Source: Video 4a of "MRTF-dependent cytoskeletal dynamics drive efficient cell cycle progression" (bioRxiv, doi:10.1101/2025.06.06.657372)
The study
The authors use SV40-immortalised mouse embryonic fibroblasts to test what the transcription cofactors MRTF-A and MRTF-B do in cell proliferation, shape and movement. The cells lack Mrtfa and carry a conditional Mrtfb allele that is inactivated by adding 4-hydroxytamoxifen (4OHT). A lentiviral construct lets doxycycline switch on HA-tagged MRTF-A together with GFP.

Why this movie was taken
It belongs to a set comparing untreated cells, cells given 4OHT only, and cells given 4OHT then doxycycline. This one is the 4OHT-only condition, without doxycycline, probably clonal line 1F2. It is the GFP channel alone (grey; GFP marks expression from the construct); the matching phase contrast view is a separate file. Single panel, Livecyte microscope, 10x objective, starting about day 12 after 4OHT. The printed counter runs from 000 to 4309 over 140 frames, apparently minutes (about 31 min per frame, about 72 h); the video legend instead says 40 h, another legend three days, both at 2 images/h. No scale bar visible in the frames supplied. The paper does not identify the small bright spots.

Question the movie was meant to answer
What GFP signal, if any, is seen in this condition, and does it change over time?

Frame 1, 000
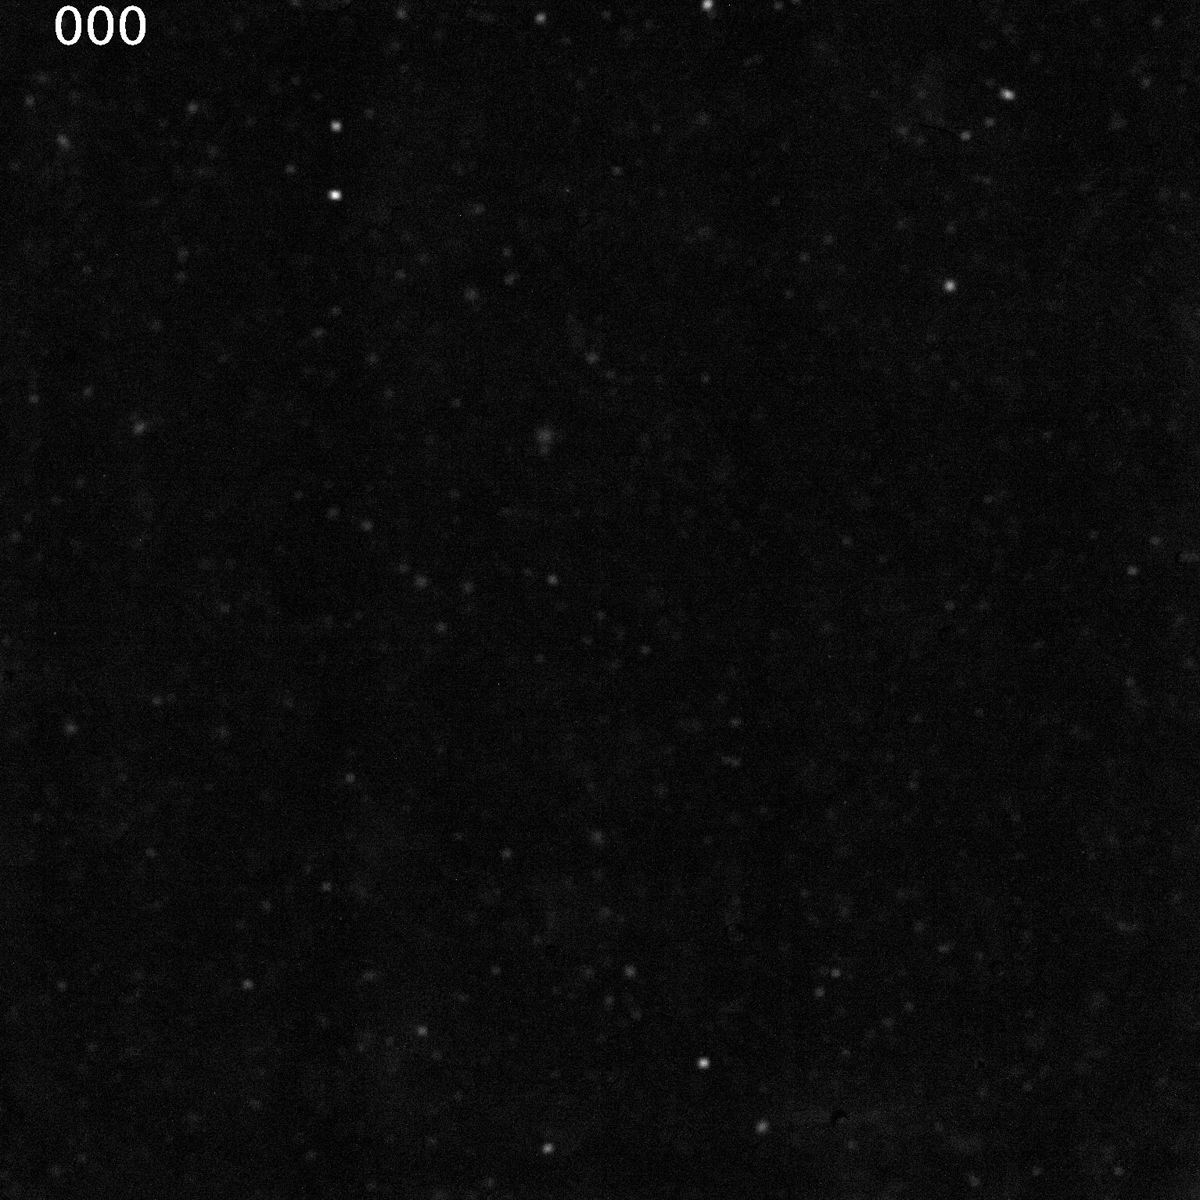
These mouse fibroblasts have lost the MRTF arm of SRF control. Normally, MRTF-A and MRTF-B are held inactive by binding G-actin. When actin polymerises, they are released, accumulate in the nucleus and work with SRF to switch on actin, adhesion and contractility genes [PMC8199744], which link the state of the cytoskeleton to spreading, movement and, as this study asks, proliferation. The cells already lack Mrtfa, and about 12 days of 4OHT should have inactivated Mrtfb and left time for the remaining protein to decay. The HA-MRTF-A/GFP construct is the rescue switch. Without doxycycline its promoter should stay nearly silent, so this channel tests for leak.

At the start the construct looks off. The matching phase view shows roughly 40 cells in this field, mostly spread and well separated, yet none stands out by GFP at its position. The compact specks are not cells, granules or debris: the same constellation appears in the GFP movies of the untreated and doxycycline-treated cultures, which are different dishes or wells, so it belongs to the imaging system. A dark notch in a pale haze near the lower edge lies on a compact body with a broad halo in phase, probably a cell or remnant floating above the focal plane. This channel cannot show Mrtfb loss.

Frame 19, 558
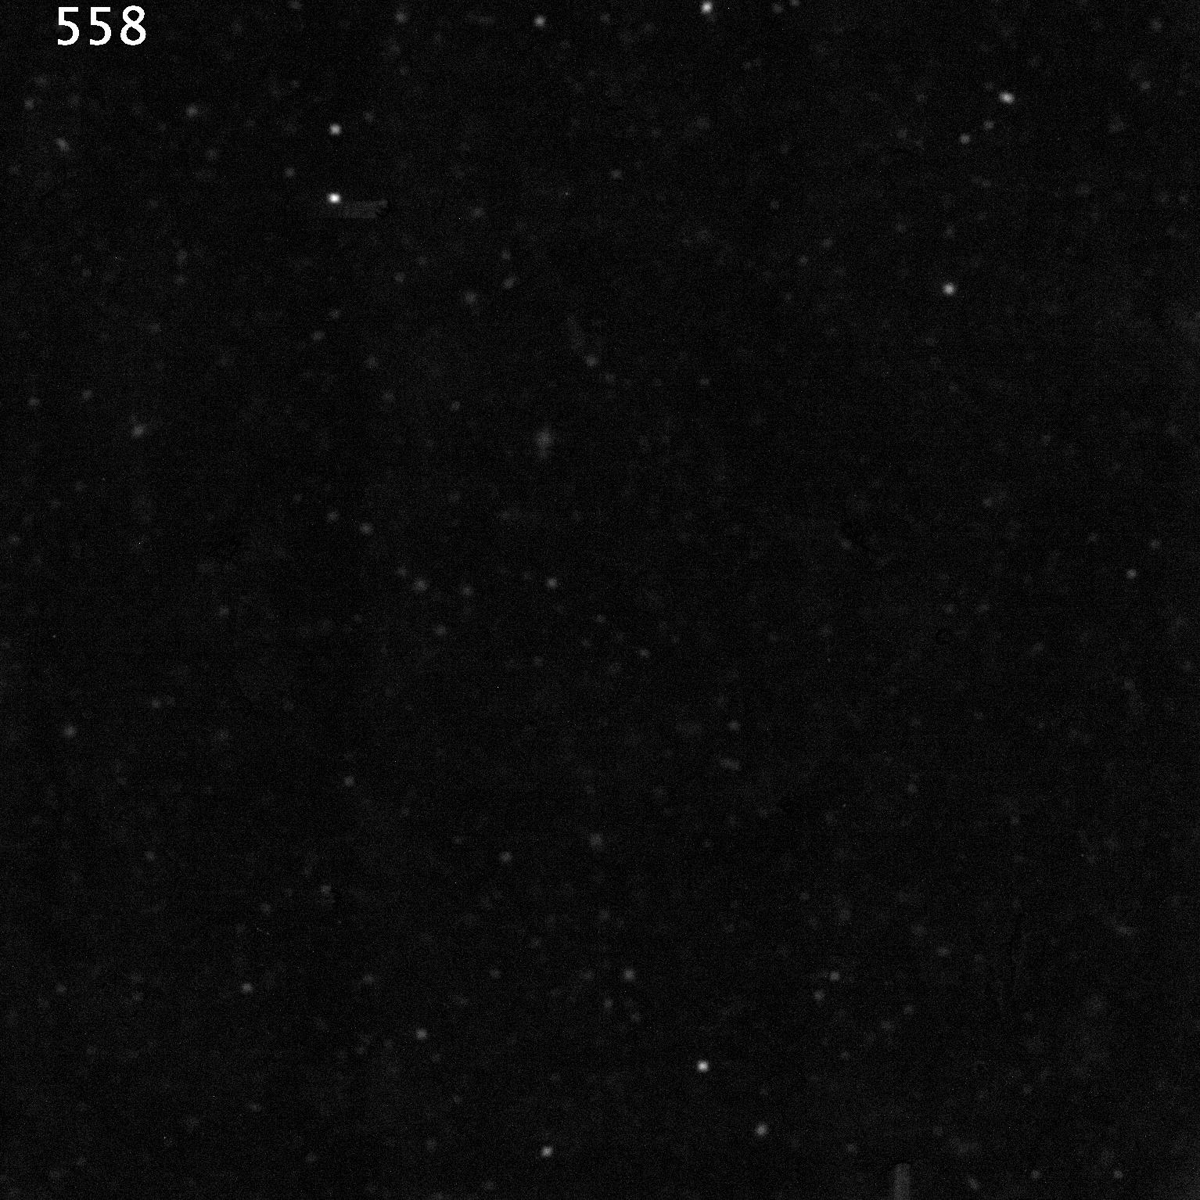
The construct stays silent through the first 9 hours or so: no fibroblast fills with GFP, although living cells are present throughout the field in the matching phase view. In the doxycycline-treated culture, individual fibroblasts have already become visibly GFP-positive by this time on the same clock. The darkness here is therefore not simply a matter of too short a wait, and it argues against a leak approaching induced expression.

One unlabelled cell changes state. Phase shows a spread fibroblast collapse over about an hour, between clocks 372 and 465, into a compact, immobile body. At the same time and place a pale streak appears here beside the brightest speck. The collapse suggests death, though nothing in these channels tests viability. The flat, straight-edged streak lies mainly beside the body rather than filling it, so it is an image-processing artefact triggered by the collapsed cell rather than GFP. The specks keep their pattern because they are part of the instrument's fixed background, so their stillness says nothing about the cells.

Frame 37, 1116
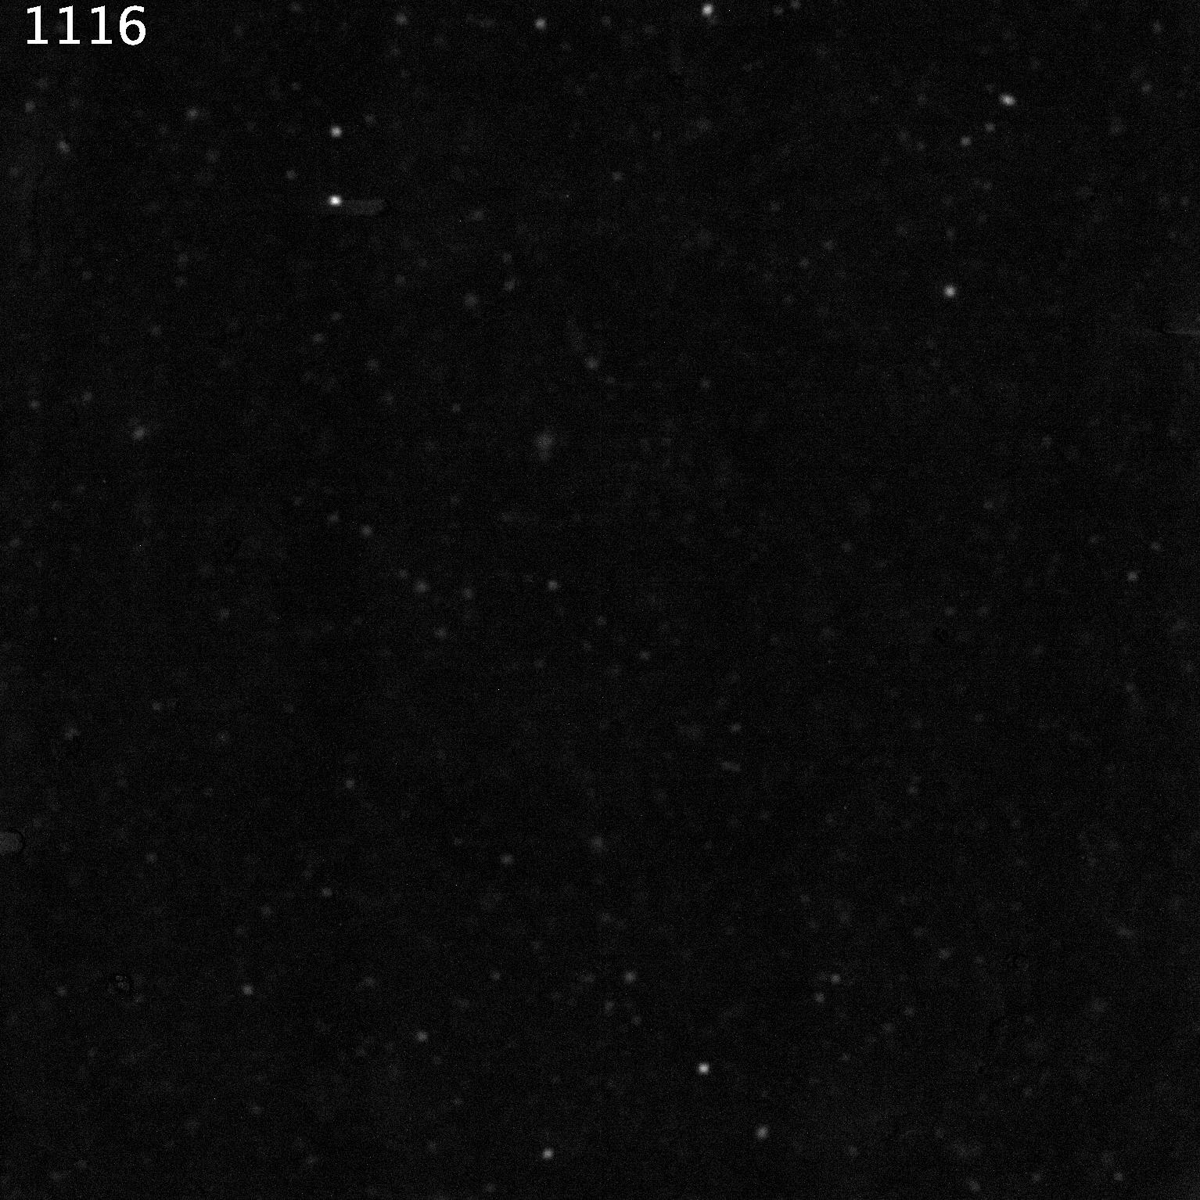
The rescue construct remains silent to about 18.6 hours on the printed clock: no fibroblast fills with GFP. GFP is usually long-lived in mammalian cells, so even slow leak from the uninduced promoter would tend to build up unless dilution by division kept pace. Fluorescence at the cell positions seen in phase is indistinguishable from background, while most cells in the doxycycline-treated culture are plainly lit by this clock. Any leak is therefore below detection, and probably little HA-MRTF-A is being made, although GFP does not measure that protein directly.

The cells themselves are not still. The matching phase view shows rounding, division into pairs and crawling during this interval, with the count rising to about 50. Small dark rings here coincide with rounded, unlabelled cells or compact remnants in phase, so this channel catches them by their optical disturbance rather than by GFP. The broader diffuse spot near mid-field belongs, like the other specks, to the fixed instrument pattern; its failure to move or split has no bearing on motility or the cell cycle.

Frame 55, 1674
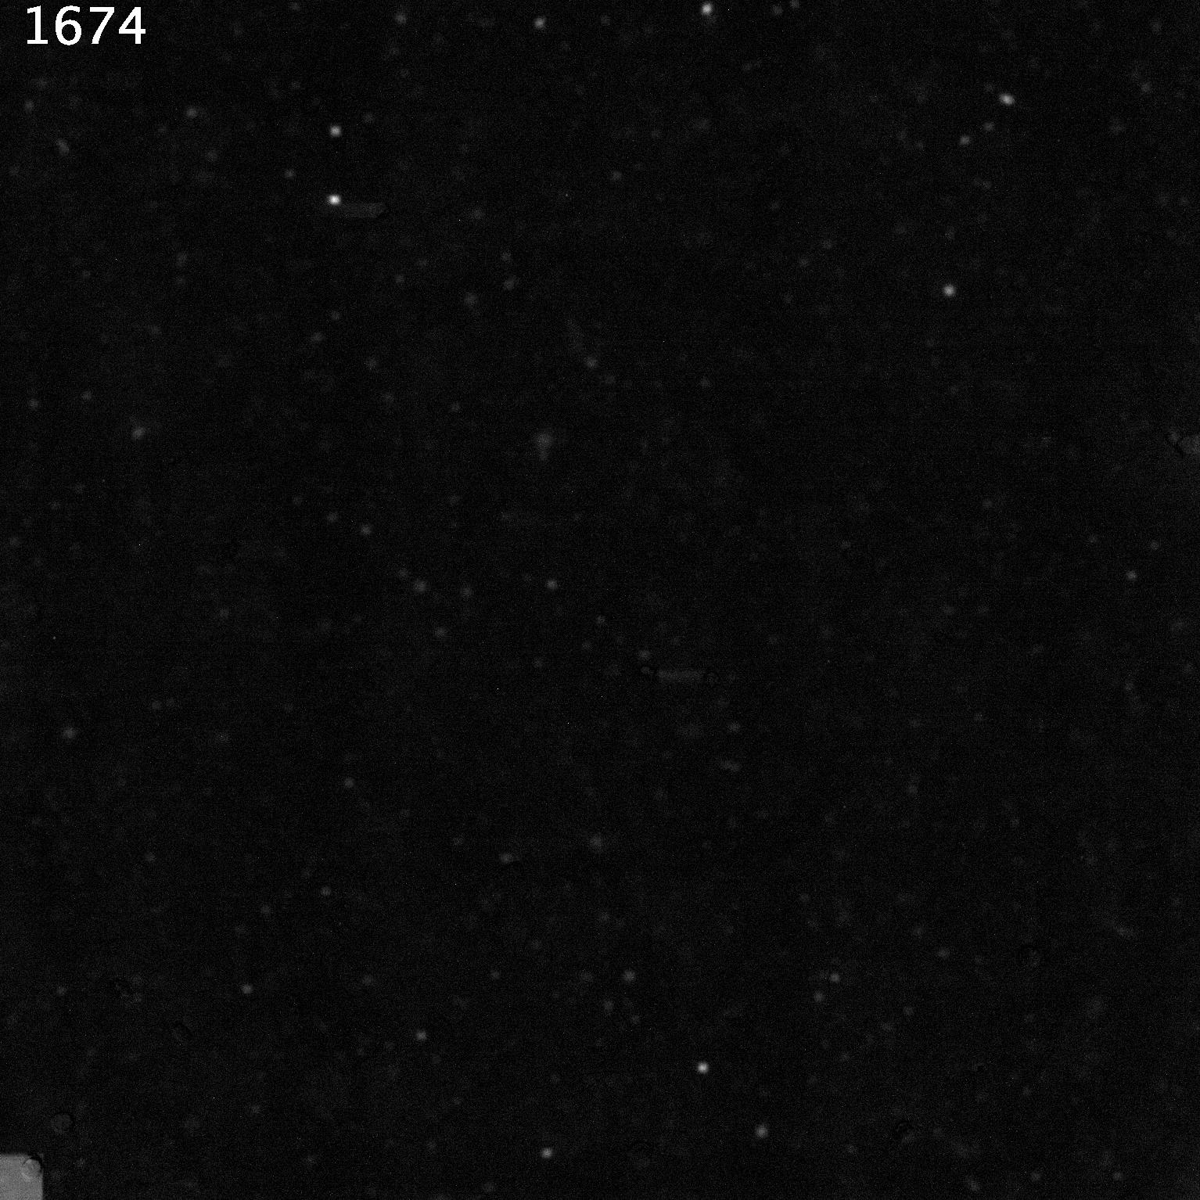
The uninduced construct stays off through about 28 hours: no fibroblast lights up in place, and none that is GFP-positive crawls in from outside the field. Lentiviral promoters can leak in rare, stochastic bursts even when the average is near zero, so watching for one bright cell is a different test from watching the whole field brighten. Neither kind of leak appears, even though the matching phase view now contains some 65 cells. If this is clonal line 1F2 and the construct was in place before cloning, its cells would share integration sites, probably leaving less cell-to-cell variation in leak.

The brighter block in the lower left corner is abrupt and straight-edged, quite unlike the round, GFP-filled cells seen in the doxycycline-treated culture. In phase, a bright rounded body with a halo lies at its edge, and a second, smooth sphere sits beside it under a faint dark ring. The block is thus best read as an artefact set off by a rounded body rather than a fibroblast switching on GFP. The dark rings do mark real unlabelled rounded cells or remnants. The specks, part of the instrument's background, have dimmed by about 15% since the start and carry no information about the promoter.

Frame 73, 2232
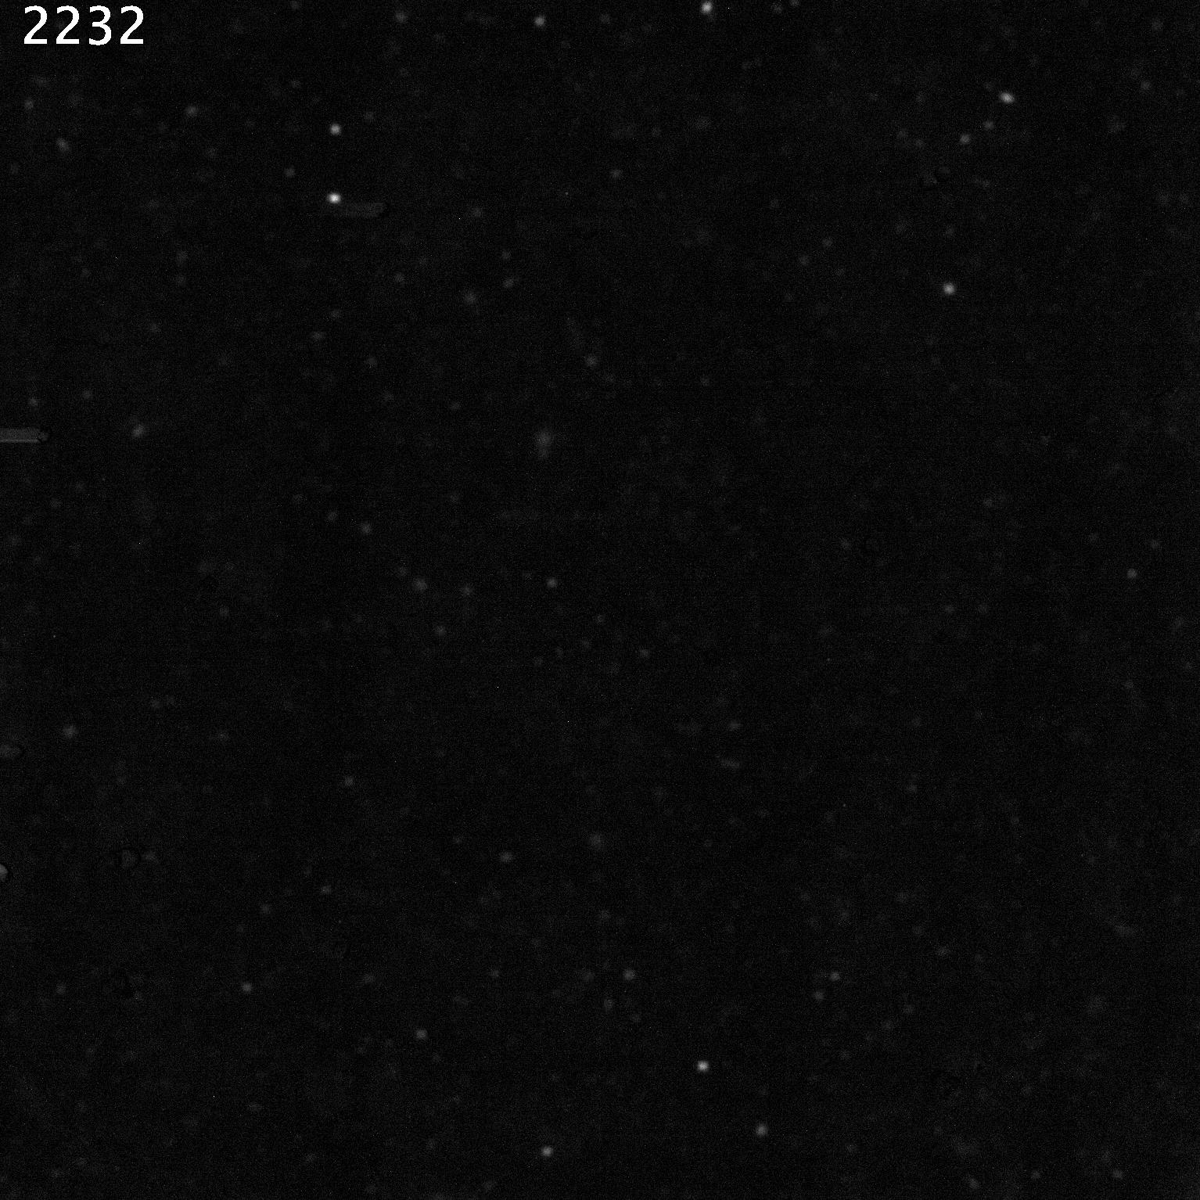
The construct remains off to about 37 hours, just past the midpoint of the printed clock: no fibroblast fills with GFP, even briefly. The bright lower-left patch fades within about three hours. In the matching phase view, the smooth sphere beside it has split into two daughters by 1705, and over the next two hours the rounded body at the patch itself gives way to spread cells. Cells that are dividing and respreading, without GFP before or after, explain the patch better than loss of GFP, which commonly persists for about a day in mammalian cells. The clear division also shows that at least some cells in this 4OHT-treated culture still complete mitosis.

Near the left edge, phase shows a spread cell collapse into a compact body at about 2108 to 2140, probably dying. A short pale streak ending in a dark ring appears at that body by 2201. Rounded or collapsed unlabelled cells therefore trigger these streaks. The fixed specks have meanwhile lost about a fifth of their starting signal, by the same fraction as in the other two cultures, which points to the illumination or display rather than to cell biology.

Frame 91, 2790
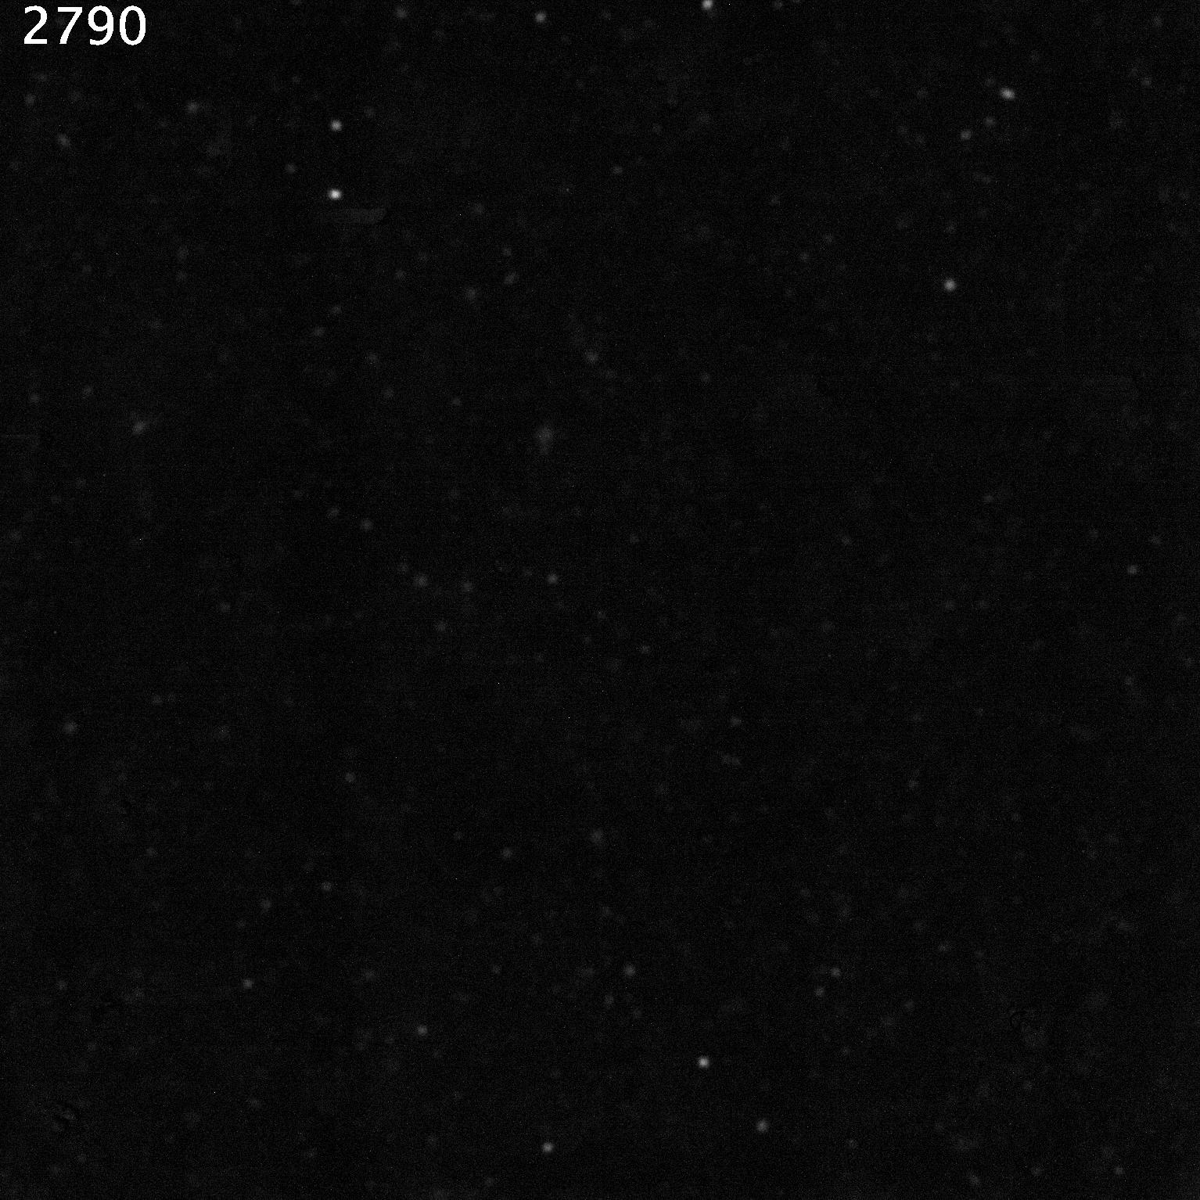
The rescue construct stays off to about 46.5 hours: no fibroblast fills with GFP, while the matching phase view shows the population growing to about 90 cells. With no detectable GFP in any of them, there is still no sign that rescue has begun on its own, although HA-MRTF-A below detection cannot be excluded.

The darkness could in principle mean that the promoter is idle but ready, waiting for doxycycline, or that the integrated lentiviral DNA has been silenced by chromatin, as can happen in long-cultured cells. The doxycycline-treated companion culture favours the first: at this clock most of its fibroblasts are filled with GFP, so general silencing is unlikely if both movies use the same line. It does not prove that every cell here could respond.

The small dark rings have mostly changed places because the rounded cells beneath them divide, respread or move. The streak at the left edge has faded although its compact body is still there in phase, so the streak's strength does not follow the body's presence or any GFP within it. The specks have now lost about a quarter of their starting signal, again as in the other cultures.

